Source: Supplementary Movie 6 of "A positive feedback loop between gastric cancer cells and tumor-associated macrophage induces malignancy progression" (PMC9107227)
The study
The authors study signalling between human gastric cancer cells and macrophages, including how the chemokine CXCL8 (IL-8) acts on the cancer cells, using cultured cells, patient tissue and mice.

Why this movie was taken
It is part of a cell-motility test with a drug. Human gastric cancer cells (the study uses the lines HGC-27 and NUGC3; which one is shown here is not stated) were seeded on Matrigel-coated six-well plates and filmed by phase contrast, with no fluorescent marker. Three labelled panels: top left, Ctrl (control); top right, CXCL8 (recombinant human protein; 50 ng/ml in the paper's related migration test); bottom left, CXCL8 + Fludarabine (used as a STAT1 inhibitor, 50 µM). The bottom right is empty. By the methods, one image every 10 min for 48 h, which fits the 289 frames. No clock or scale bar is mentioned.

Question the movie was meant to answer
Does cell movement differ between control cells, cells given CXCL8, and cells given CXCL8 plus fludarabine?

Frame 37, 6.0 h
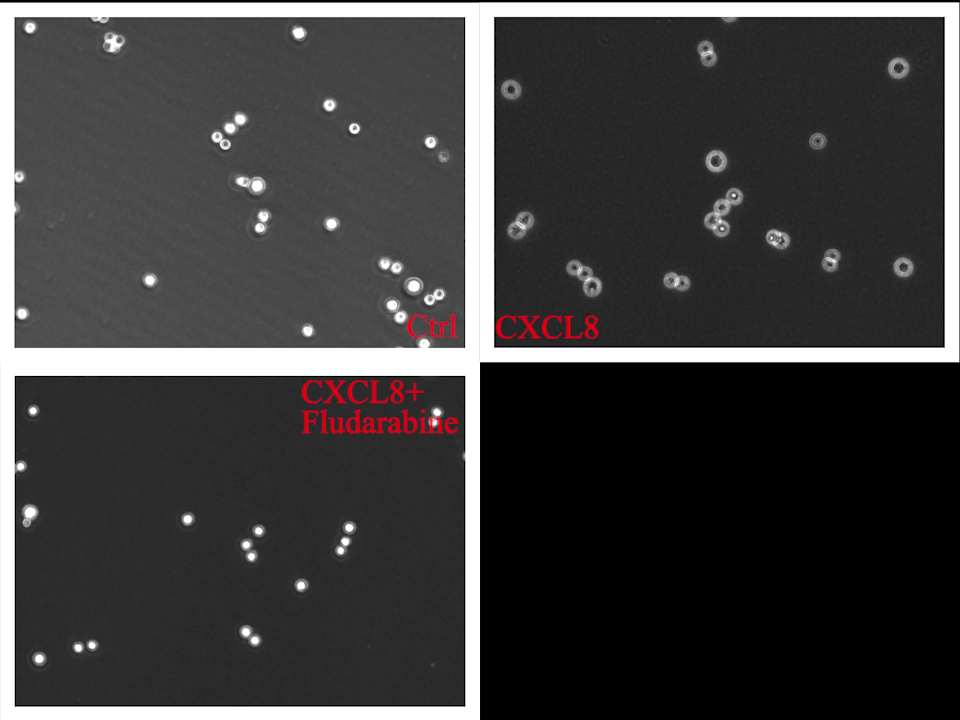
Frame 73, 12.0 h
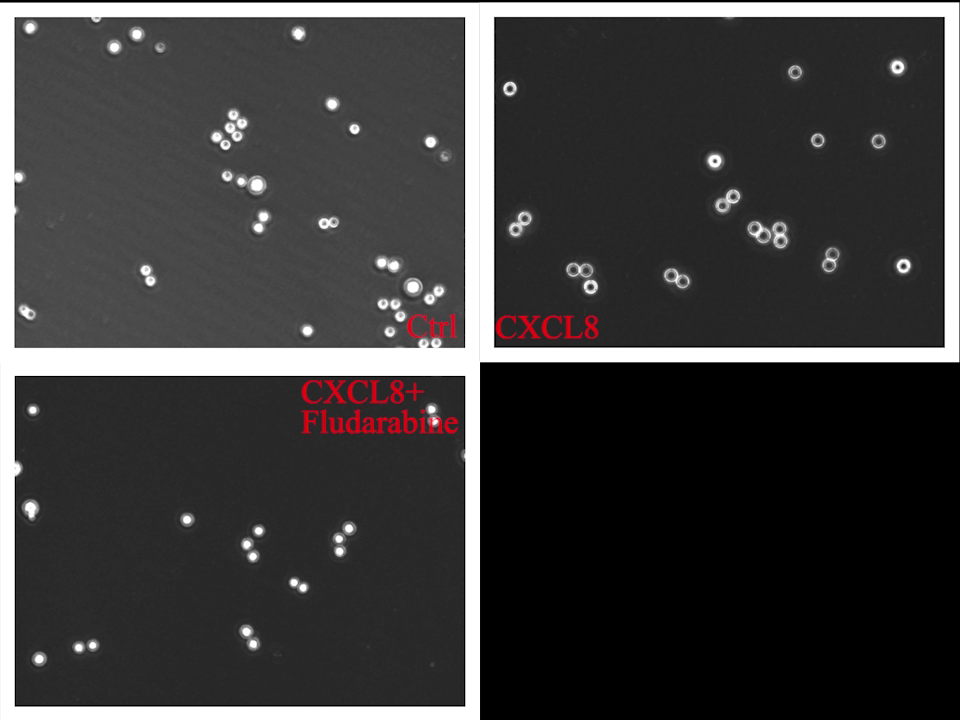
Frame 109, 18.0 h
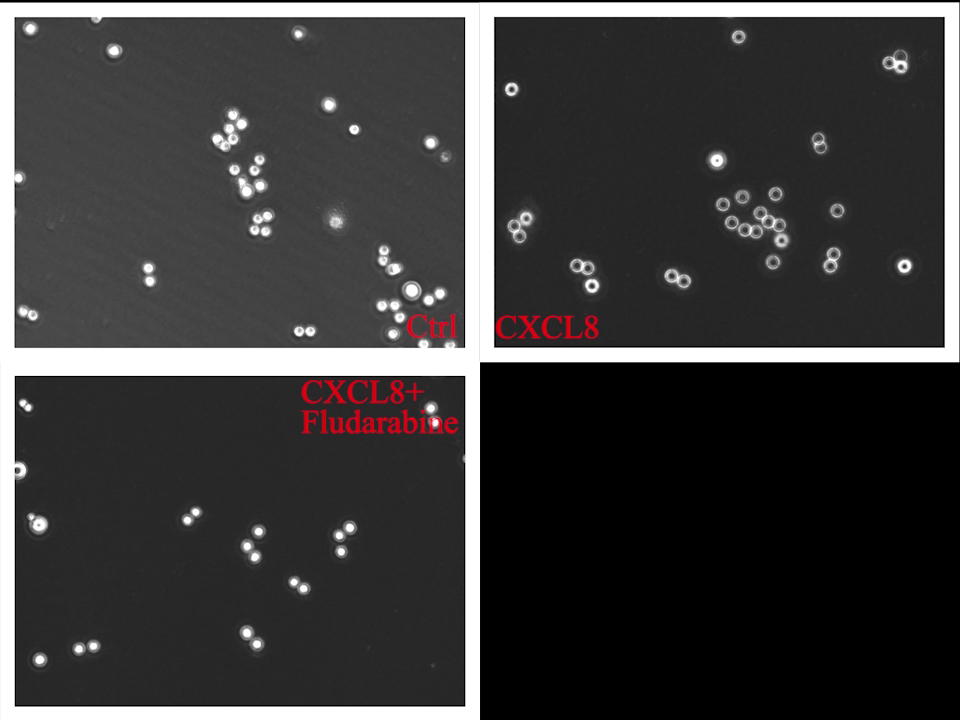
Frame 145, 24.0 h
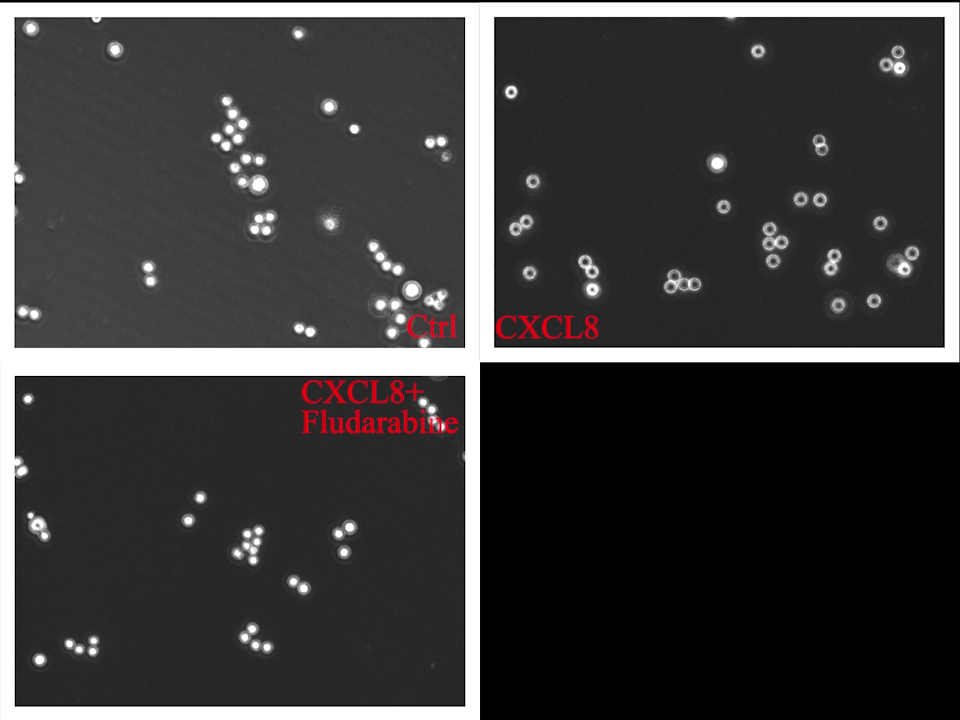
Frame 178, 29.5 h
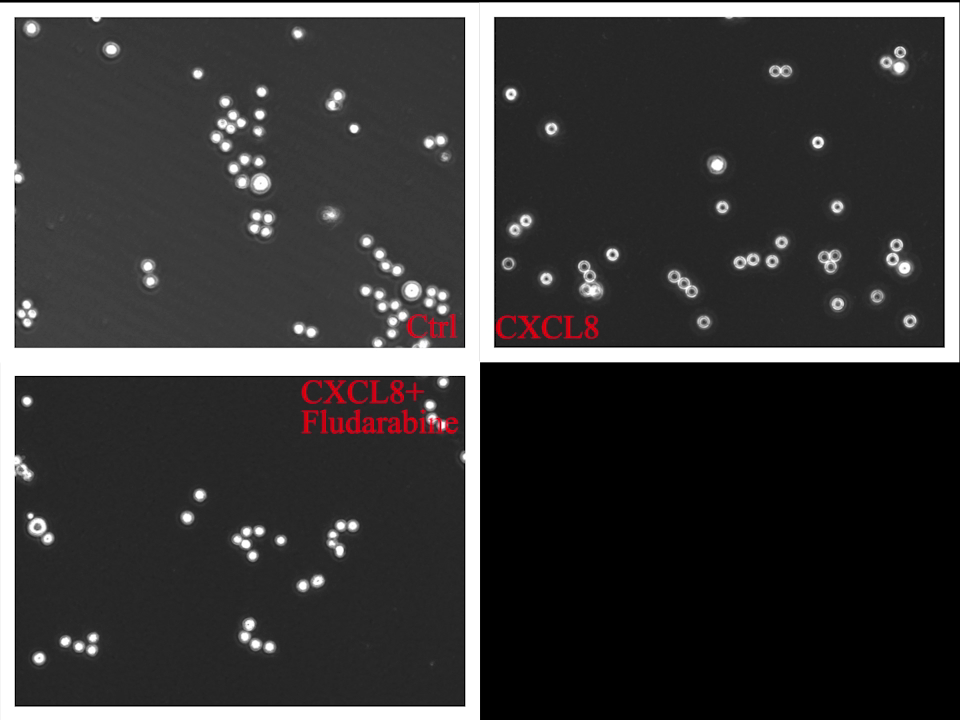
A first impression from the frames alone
Cells that fail to separate seem to keep a cell-cycle clock: they split again, or die, about one cycle later. Seen: by the frames and notes, the lower-left CXCL8 cell splits near 6.8 h, is one body by about 9.5 h and splits again near 29.5 h. A top-right CXCL8 tripolar daughter (about 15.3 h) splits again near 37.8 h. A control product of the 5-6 h four-part split becomes three by 32 h. The central control giant splits near 15 h and turns grainy at 42 h. The fludarabine-treated giant splits near 21 h and becomes lobed at 46 h. These intervals are roughly 22-27 h, close to or a little longer than the 17-22 h cycles measured for normal sisters here. Inference: failed separation may not arrest these cells. They could re-replicate on schedule, and the giants' death could come at their next mitosis and not at random times. The lobed fludarabine body could then be a lethal multipolar mitosis. Known: tetraploid cancer cells lacking an effective p53 response can keep cycling, with extra centrosomes favouring multipolar spindles. The link between death and scheduled mitosis is a guess from two cells.

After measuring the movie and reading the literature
Cells that fail to separate divide again later
Five of seven stomach cancer cells that split and then partly or wholly flowed back together split again 18 to 26 hours later, so failing to separate did not stop them, but the idea that the giant cells die on the same schedule was not shown.

What could not be tested comes first: there is no nuclear or membrane marker, my size measurement failed, and undivided cells were not put through a survival analysis.

HGC-27 cells on Matrigel mostly stay round, so a division is one ball becoming two or more, and a failed one is pieces rounding back together. In the main movie I followed seven first failures to a later event. Five split again after 17.7 to about 26 h; two ended in a granular or lobed event. The lower-left CXCL8 cell is the cleanest: it divides at 6.3 h, is one body by 9.3 h, divides at 29.2 h and fails again. In the top-right cell two of three parts are seen to re-merge; in the other three, merging is judged from a larger body.

The pattern is not tied to treatment: it occurs in controls, with CXCL8, and in two other HGC-27-like movies, with five intervals from four cells, 15.8 to 27.2 h. One control cell there split three times, with re-fusion between. Pooled, failed cells re-split after 21.3 h (SD 3.8, n=10) and normal sisters after 18.8 h (SD 2.1, n=15), a difference not resolved (p=0.11). "Clock" is too strong: scatter is larger, the 48 h window hides long intervals, and large cells wait 28 to more than 33 h for a first split or do not split at all.

Death one cycle later is not supported. The central control giant collapses 27 h after splitting and the fludarabine giant becomes lobed after 25 h, but the latter is followed for only 2 h and survived an earlier lobed state. Cell C335 also turns granular, then lobed, as it starts to split. The control corner giant disintegrates after at least 46 h with no split.

The best explanation is failed cytokinesis, or late re-fusion of incompletely separated sisters, followed by re-entry into the cycle. Re-replication and the cause of failure are inference; poor adhesion on Matrigel is one untested possibility.

The searched text, Fig. 4 and the supplement's text do not mention failed division. The biology is known: cells made polyploid by failed cytokinesis or fusion divide, often multipolarly, or die (PMC6721694), and most binucleated cancer cells enter mitosis (PMC3208627). What is left is a timed example in this line, a new case of a known kind.

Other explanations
1. Stacked separate sisters mistaken for fusion: about 15%. It does happen to a normal central CXCL8 pair (f97-105, f229-233) and remains open for the 3 main cases where merging was judged from a larger body. Against it in the others: the body stays single for many hours and divides as one. 
2. Late fusion of sisters rather than furrow regression: likely for some (about 35%). Fludarabine last piece 9 h after splitting, control giant about 5 h, MOESM8 si-CXCR cell about 10 h. An unresolved bridge would look the same. 
3. Wrong lineage: about 5%. 
4. Window selection: certainly acts on the interval list; its size was not modelled. 
5. Giant death in interphase, from size or culture stress: about 60% for the giants' ends; supported by the corner giant, untested without a nuclear marker.

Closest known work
PMC6721694 (opened, passages read), nearest: heat-stressed MGC-803 and MCF-7 filmed long-term; cells made polyploid by cytokinesis failure, slippage or fusion divide bipolarly, multipolarly or die, also in unheated controls (fused MGC-803 controls 70.6% multipolar, 23.5% bipolar, 5.5% apoptosis). Same: re-division after failed separation. Differs: lines, heat; no split-to-split intervals in the passages read.
PMC3208627 (opened, passages read): 86-91% of cytochalasin-made binucleated HCT116, H1299 and HeLa enter mitosis whatever the p53 status. Same: re-entry. Differs: drug-induced, nuclear marker.
Not opened, search openings only: PMC9957731 (giant cells tracked through endomitosis), PMC6702736 (cytokinesis in detached cells), PMC4891019 (cytokinesis regression after chrysotile).
Left as new: only the intervals and serial failure in round HGC-27 on Matrigel.

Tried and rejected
Repeated frames: none. Area before and after fusion: code failed, it returned the whole panel border, so no size is claimed. Interval comparison: no resolved difference from normal (p=0.11), which does not prove equality. Stacking: real in a normal pair, rejected only for the long-lived merged bodies. CXCL8 or fludarabine as the cause: rejected, since controls and other movies show it. Granular flash as a sign of death: rejected, since C335 shows it when starting to split. Normal intervals came from legible lineages, not a census.

